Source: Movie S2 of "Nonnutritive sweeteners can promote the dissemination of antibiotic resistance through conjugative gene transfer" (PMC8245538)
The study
The authors expose bacteria to four nonnutritive sweeteners (saccharine, sucralose, aspartame, acesulfame potassium) and test whether these affect the conjugative transfer of plasmids carrying antibiotic resistance genes.

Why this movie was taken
It is the sweetener-treated example of single-cell imaging in a microfluidic chamber; Movie S1 is the untreated control. Donor and recipient Pseudomonas alloputida were mixed 1:1 and loaded with acesulfame potassium (ACE-K, 300 mg/L) in PBS with 100 µM IPTG. Donors carry the gfp-RP4 plasmid and dsRed/GFP-lacIq, and fluoresce red. Recipients are wild type, with no fluorescence (grey). GFP (green) is encoded on the plasmid; the authors count a cell that is green only, without red, as a recipient that has received the plasmid. Single panel: merge of phase contrast, red and green. The printed clock runs from 0 to 115 min; 24 frames, so about 5 min apart. Temperature is given as 30 °C in the legend but 25 °C in the methods. No scale bar is visible in the frames checked.

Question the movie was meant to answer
In the presence of ACE-K, does the plasmid pass from donor to recipient cells, and if so when, where and how often?

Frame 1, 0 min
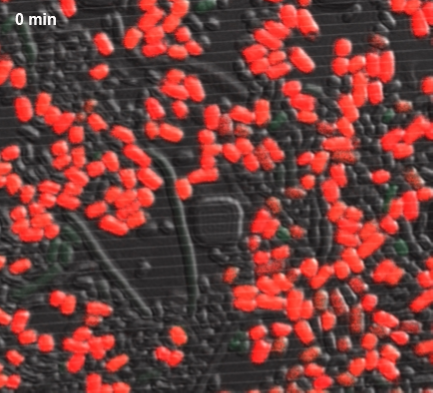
Two populations of the soil bacterium *Pseudomonas alloputida* are packed together here, and the question is whether a plasmid crosses between them. Donors carry dsRed and the conjugative plasmid RP4 tagged with gfp; recipients carry neither. From other work, RP4 makes a type IV secretion channel and short, rigid pili that hold cells in close contact, while a relaxase nicks one plasmid strand and leads it into the neighbour. The recipient must then copy the strand, express gfp and mature the protein, so fluorescence lags transfer. The donor's LacIq should restrain gfp, but IPTG loosens that repression, so GFP counts as transfer only in cells lacking dsRed. In PBS there is little to grow on, so new GFP cells should come mainly from transfer rather than division.

At the start, donors sit in clumps and chains threaded among crowded, unlabelled recipients, giving many donor–recipient contacts. Some donors have dim, mottled dsRed, perhaps from uneven expression or damage. A few long filaments suggest cells that failed to divide. Several cells already show faint GFP without obvious dsRed. They may be transconjugants formed during mixing and loading, but autofluorescence or donors with little dsRed could look similar, so they set the baseline for later gains.

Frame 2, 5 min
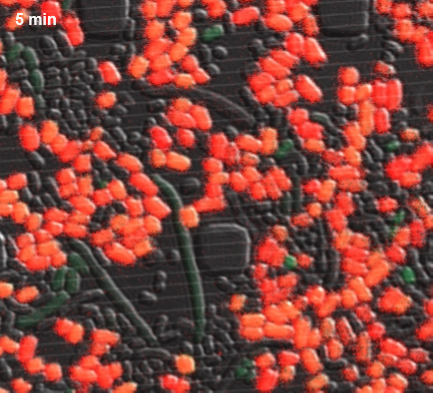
The donors now show GFP alongside dsRed more clearly, but mostly by a step they share: GFP rises about 2.4-fold in the typical donor, and those that look most mixed are largely the ones that already had most GFP at 0 min. The differences between neighbours therefore existed before this interval. Uneven release from LacI by IPTG could have made them, as could plasmid copy number, and they show why GFP in a dsRed cell says nothing about transfer. Five minutes is short for making and maturing that much GFP in every donor at once, and both signals also look grainier, so focus, exposure or display probably accounts for most of the gain.

The GFP-positive cells without obvious dsRed are those already faint at the start, including small cells touching donors and a long filament, and they brighten along with the donors. They may be early transconjugants, but the filament's weak, even signal could also be autofluorescence. No previously dark recipient has convincingly switched on, so new transfer is not shown. The clumps keep their arrangement. In the open gap beside the long filament, two loose unlabelled bodies lie where one lay before; they are probably recipients swimming or carried by fluid, unless the changed focus has revealed one.

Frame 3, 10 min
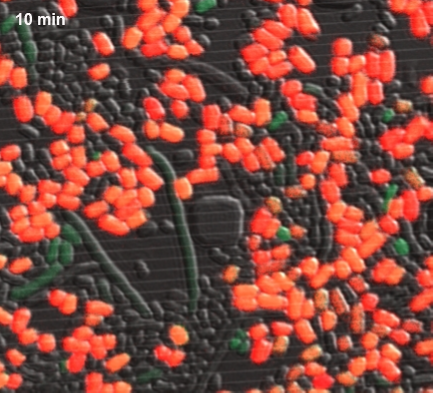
The GFP-positive cells without obvious dsRed look brighter and more evenly filled, but they do not stand apart from the donors. The small cells gain about 1.3- to 1.7-fold and the typical donor about 1.3-fold, as grain clears, so the rise need not be GFP build-up in transconjugants. The long filament instead dims slightly. That could mean a different source of fluorescence, such as autofluorescence, or simply a filament lying at another height; it does not show that the small cells are expressing newly acquired plasmid. These are the same cells as before, and I see no convincing new recipient switching on. Packed neighbours hold their positions, so donor–recipient contacts persist.

The donors with weak dsRed look mottled again, with relatively more GFP, while bright donors beside them are unchanged. Their dsRed has fallen back toward its 0 min level rather than to a new low, so this is probably a return to the earlier imaging state, which shows up most in dim cells; it is not evidence of leakage. Only one loose unlabelled body is now visible in the gap beside the long filament, where there were two at 5 min.

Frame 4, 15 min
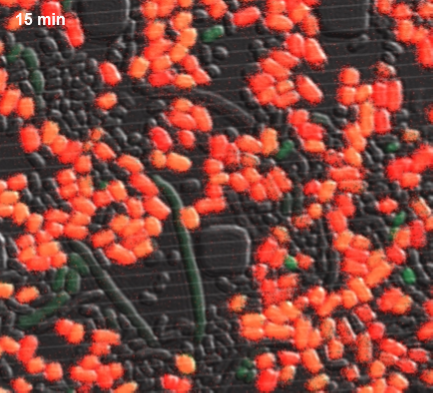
No new recipient has switched on GFP. The cells with GFP but no obvious dsRed are the same ones as at 10 min, and the small ones, including those beside donors, are somewhat dimmer; donors slip by about a tenth too. A cell that was steadily making and maturing GFP should not fade in five minutes, so these ups and downs say little about reporter synthesis. The mottled donors look more evenly filled with dsRed, while a red speckle also covers cell-free areas, so focus or gain probably explains both.

The whole community has shifted together, back to where it lay at 5 min, leaving packed neighbours and donor–recipient contacts intact; this is displacement of the view, not bacterial movement. The second loose unlabelled body seen in the gap at 5 min, and missing at 10, is back in almost the same place. A swimming cell would rarely do that, so either focus hid it at 10 min or these pictures are not in strict time order. Either way, the early GFP changes should not be read as kinetics. Plasmid transfer may still be under way unseen, since a newly entered strand must be copied and expressed before GFP shows.

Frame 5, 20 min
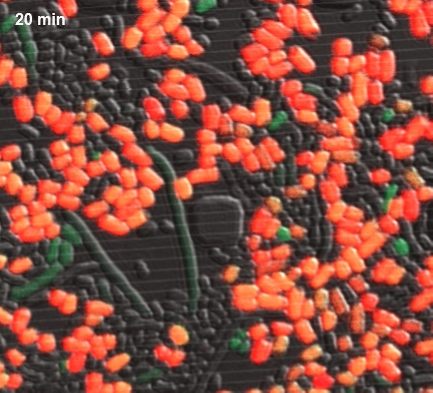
The bacteria tell us nothing new here, because the picture repeats the one shown at 10 min. Every recipient, every loose body and every donor lies exactly as it did then, down to the fine texture, which did not hold even across single intervals of this movie so far. GFP is merely shown about a fifth brighter, by almost the same factor in every donor. The rise in the GFP-positive cells since 15 min, and the mottled donors' renewed lean toward GFP, are therefore display and not plasmid gene expression. No dark recipient has switched on, but this time point cannot count as independent evidence that none did.

The most informative cell is still a slender GFP-positive rod lying against a bright donor. Its signal runs along its length, as it did at 10 min, whereas at 5 and 15 min it broke into a bright end and a mixed patch beside the donor. It may be an early transconjugant still touching its donor, or two cells end to end, with donor glare sometimes hiding part of the signal. The contact suits RP4 transfer but does not identify its source.

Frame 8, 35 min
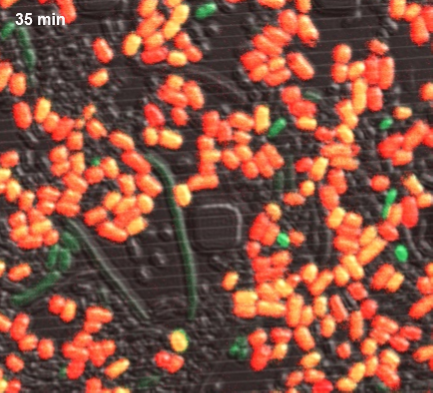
The plasmid shows no visible spread: no dark recipient has convincingly switched on GFP between 20 and 35 min, including those touching donors. The 25 min picture cannot test this, because its bacteria lie just as they did at 0 min, with GFP simply shown about 3.8 times brighter in all donors. The real comparison starts at 30 min. There GFP is about 1.3 to 1.75 times higher than at 25 min in donors, small GFP-positive cells, dim groups and the long filament alike, then slips slightly at 35 as the image softens. Fresh synthesis or maturation would hardly raise every class of cell by a similar factor in one step, so an exposure or display change probably explains it, and the brightening gives no evidence of higher gfp expression in transconjugants.

Donors keep almost the same ranking in GFP through the step, so it exposes differences already present between neighbours; uneven release from LacI or plasmid copy number could underlie them. The slender rod beside its donor narrows midway, favouring two cells end to end, though a constricted single cell remains possible. A few recipients are not fixed in the clumps: three loose unlabelled bodies lie in the gap beside the long filament at 30 min and sit in new positions at 35, probably swimming or carried by fluid.

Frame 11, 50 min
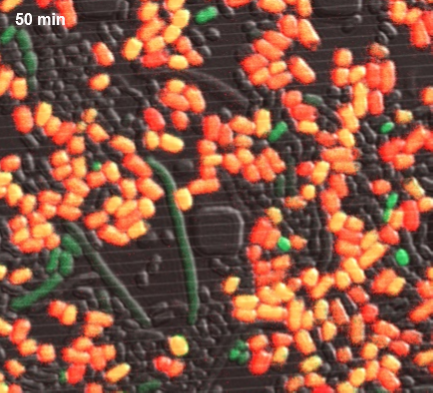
The plasmid still shows no visible spread: between 35 and 50 min no dark recipient has convincingly switched on GFP, even among those touching donors. The established GFP-positive cells rise only modestly, in step with a gain of about a fifth in the donors as the image sharpens, so there is no sign that they are accumulating reporter on their own. Non-growing cells in PBS may make little new protein, so a recipient could hold the plasmid without yet showing it.

Sharper outlines make the slender GFP-positive rod look like two cells end to end, the nearer one against a donor. This could be a pair that was already there or a late division; the change in focus prevents a choice. A dim GFP-positive cluster next to donors also resolves into several small cells, not new transconjugants.

Several donors look patchier, most strongly at 45 min, with partial recovery by 50. Low dsRed, uneven focus or damage all remain possible. In the gap beside the long filament the loose unlabelled bodies settle from three to two, which then stay close together, so only a few recipients are free to move while the packed ones keep their donor contacts.

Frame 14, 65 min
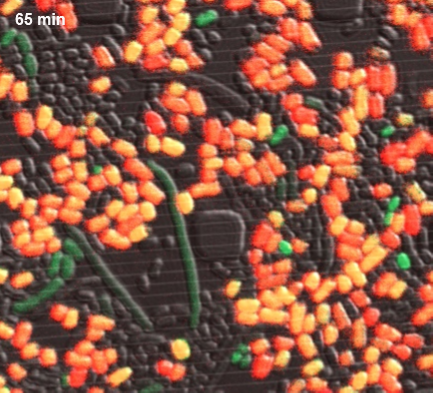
The plasmid has still not visibly spread: no dark recipient switches on GFP between 50 and 65 min, and the established GFP-positive cells end about as bright as they began. By the printed clock recipients have now touched donors for over an hour, so a short maturation delay alone becomes a weaker explanation for the silence. Transfer may be rare here, or PBS-starved recipients may express gfp too poorly to reveal it.

The bacteria also show little growth. The filaments have not clearly lengthened, and the slender GFP-positive pair beside its donor remains a pair. The two loose unlabelled bodies in the gap beside the long filament stay throughout; the lower one only tips back and forth, as a loosely held recipient might, although focus changes too.

Donors with weak dsRed turn mottled at 55 min, along with grain across the field, then largely fill in again by 65. This reversal favours imaging noise in dim cells over the damage I left open at 50 min, though a few remain patchy.

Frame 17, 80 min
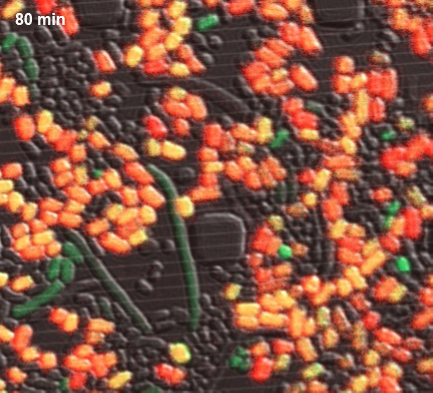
The plasmid still shows no visible spread: between 65 and 80 min no dark recipient convincingly switches on GFP, whether beside donors or beside the GFP-positive cells. The second group matters because in other work a recipient that has received RP4 can make its own transfer apparatus and pass the plasmid on. If these cells are transconjugants, none has produced a visible cluster of newly positive neighbours. Onward transfer may be rare, or starvation in PBS may limit the energy and protein synthesis needed for transfer and gfp expression.

The two brightest small cells and the long filament hold their signal, while several weaker GFP-positive cells beside donors become ragged and slightly dimmer. Many donors turn patchy between 70 and 75 min and stay so at 80, as outlines sharpen. Because this recurs in both populations, focus or noise explains it better than plasmid loss or damage. The filaments do not clearly lengthen, and donor–recipient contacts persist.

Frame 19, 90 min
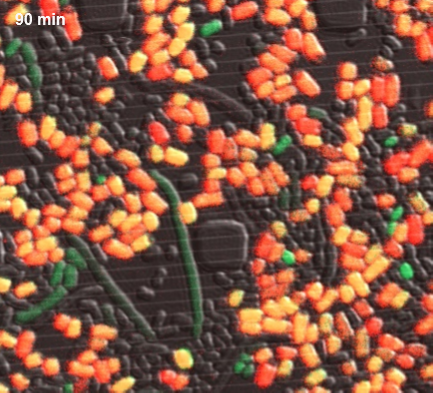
The plasmid still shows no visible spread between 80 and 90 min: the GFP-positive cells are the ones already established, and no dark recipient beside them or beside donors convincingly switches on. LacI repression is unlikely to explain this silence, because lacIq belongs to the donor and a wild-type recipient should express incoming gfp freely. That leaves rare transfer or poor reporter production. Besides starvation, GFP needs oxygen to mature, so low oxygen among packed cells could also hide a transfer, though nothing here measures it.

The weaker GFP-positive cells that looked ragged at 80 min are smooth again by 85 and stay so, which argues against plasmid loss. In the slender pair, the cell nearer the donor clears from a mixed patch to clean GFP in the same step, as many donors fill in, so this is better imaging rather than new synthesis. A few dim donors stay mottled, probably because their dsRed is low. The filaments do not clearly lengthen, and neighbours keep their contacts.

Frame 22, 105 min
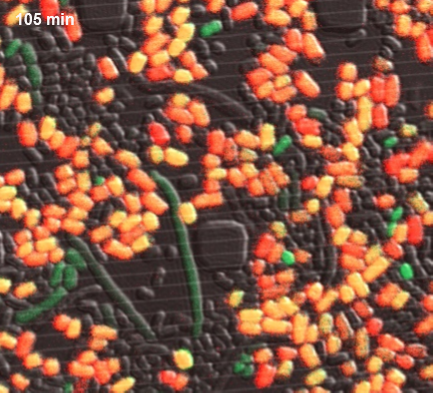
The plasmid's visible spread remains stalled: no dark recipient convincingly switches on GFP between 90 and 105 min. The brightest small GFP-positive cells, the slender pair beside its donor and the long filament all hold their signal. The small GFP-positive cell enclosed by donors only flickers, and donors keep almost exactly the same GFP level and ranking, so nothing here points to reporter build-up or plasmid loss. In other work GFP is very stable, so in non-growing cells that barely dilute it, signal from an early transfer could persist with almost no new synthesis.

Donors stay locked in their clumps. The loose unlabelled bodies in the open gap beside the long filament keep roughly their places, and the changes in their outlines are too small to separate tilting from focus. Even the recipients with most freedom are therefore meeting few new donors now, which leaves transfer largely to the contacts already in place.

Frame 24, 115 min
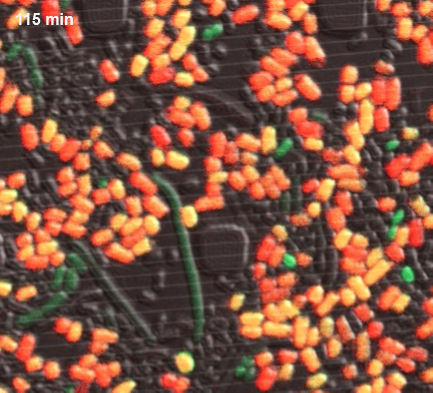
The recipients end the movie without visible plasmid spread: between 105 and 115 min no dark cell convincingly switches on GFP, beside donors or beside GFP-positive cells. The bright small GFP-positive cells and the slender pair persist, as expected if a stable reporter is barely diluted without growth. The dimmest filaments and their neighbours fade slightly at 115 min, while patchy donors fill in and recipient outlines soften; this points to a focus change, not plasmid loss or new synthesis.

Over the whole recording, the cells with GFP but no dsRed are the same ones from the first picture to the last, and they brighten only along with the donors. The small bright ones are the best candidates for transconjugants; the weak, even signal in filaments could still be autofluorescence. When they gained the plasmid is unclear: mixing or loading is possible, but the 0 min picture is used again at 25 min with GFP shown brighter, so it is not a reliable starting state. The movie fits plasmid transfer in ACE-K but does not catch it happening, and whether ACE-K raises its frequency needs counts against the untreated control. Starved recipients may also carry plasmid without visible GFP.

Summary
Donor *P. alloputida* carry dsRed and gfp-tagged RP4. From other work, RP4 passes a single DNA strand through a secretion channel to a touching recipient, which must copy it and express gfp before it shows. Donors and most recipients stay packed in contact on a clock of 0 to 115 min, with no clear growth; a few loose unlabelled cells shift in an open gap. GFP without obvious dsRed is already present in the first picture, in small cells, a few beside donors, and in some filaments. These cells and the donors then brighten together, about three- to sixfold to 30 min, and stay roughly level. That rise is not reliable evidence of synthesis. The 10 and 20 min pictures are the same, and so are those at 0 and 25 min, with GFP scaled up by nearly one factor in all donors (about 1.2 and 3.8). The 5 and 15 min pictures have loose cells placed as they are near the end. Because dsRed is near its display ceiling, scaling up GFP alone makes donors look more mixed. No dark recipient convincingly switched on. Starved cells in PBS may transfer rarely or make too little GFP to reveal transfer; nutrient limitation lowered transfer of another IncP-1 plasmid in *E. coli* (PMC8326584).

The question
The movie answers this partly. GFP-positive cells lacking dsRed are visible in ACE-K, so transfer is plausible, but no event is captured. The legend reports a succession of 20 conjugation events. Roughly twenty GFP-only bodies can be found if dim groups and filaments are counted, but all are there in the first picture and none gains clearly on the donors, so a succession is not seen. The best candidates are about ten small cells. Some touch donors, including the slender pair, but others are isolated, so present contact does not identify the source. Transfer may have preceded recording, but the repeated early pictures leave the starting state and the timing unsure. In the untreated Movie S1, two cells next to donors do brighten relative to donors, more than doubling, so visible switching-on seems possible in PBS; that movie also repeats pictures (0 and 20 min, for example), so its early timing is unsafe too. Donors gain GFP there as well, so that gain is not specific to ACE-K. The two movies show different areas and cell densities, and one field of each cannot give a frequency or an ACE-K effect.

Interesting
Neighbouring donors have very different GFP levels, and their ranking is already set in the first picture and barely changes to 115 min. LacI level, IPTG uptake or plasmid copy number may vary between cells, but the movie gives no sign of derepression spreading through them over time. I am fairly sure of the variation, unsure of the cause. Single-cell ratios across IPTG doses from raw, unscaled images, with plasmid copy number measured, would test it.

Some filaments carry weak, even GFP, while another in the same field stays almost dark. Autofluorescence common to all filaments is therefore less likely, though focus could differ. They may be transconjugants whose division was blocked. Confidence is low; plasmid-free controls, emission spectra and plasmid-specific FISH would help.

The GFP-positive cells seem to fall into bright isolated cells and dimmer groups with similar signal. The groups may descend from one early transconjugant, or the two classes may differ in plasmid copy number or physiology. Confidence is low to moderate. Recording from the moment of mixing, with a fluorescent marker for plasmid DNA and a second marker in recipients, would separate descent from transfer.

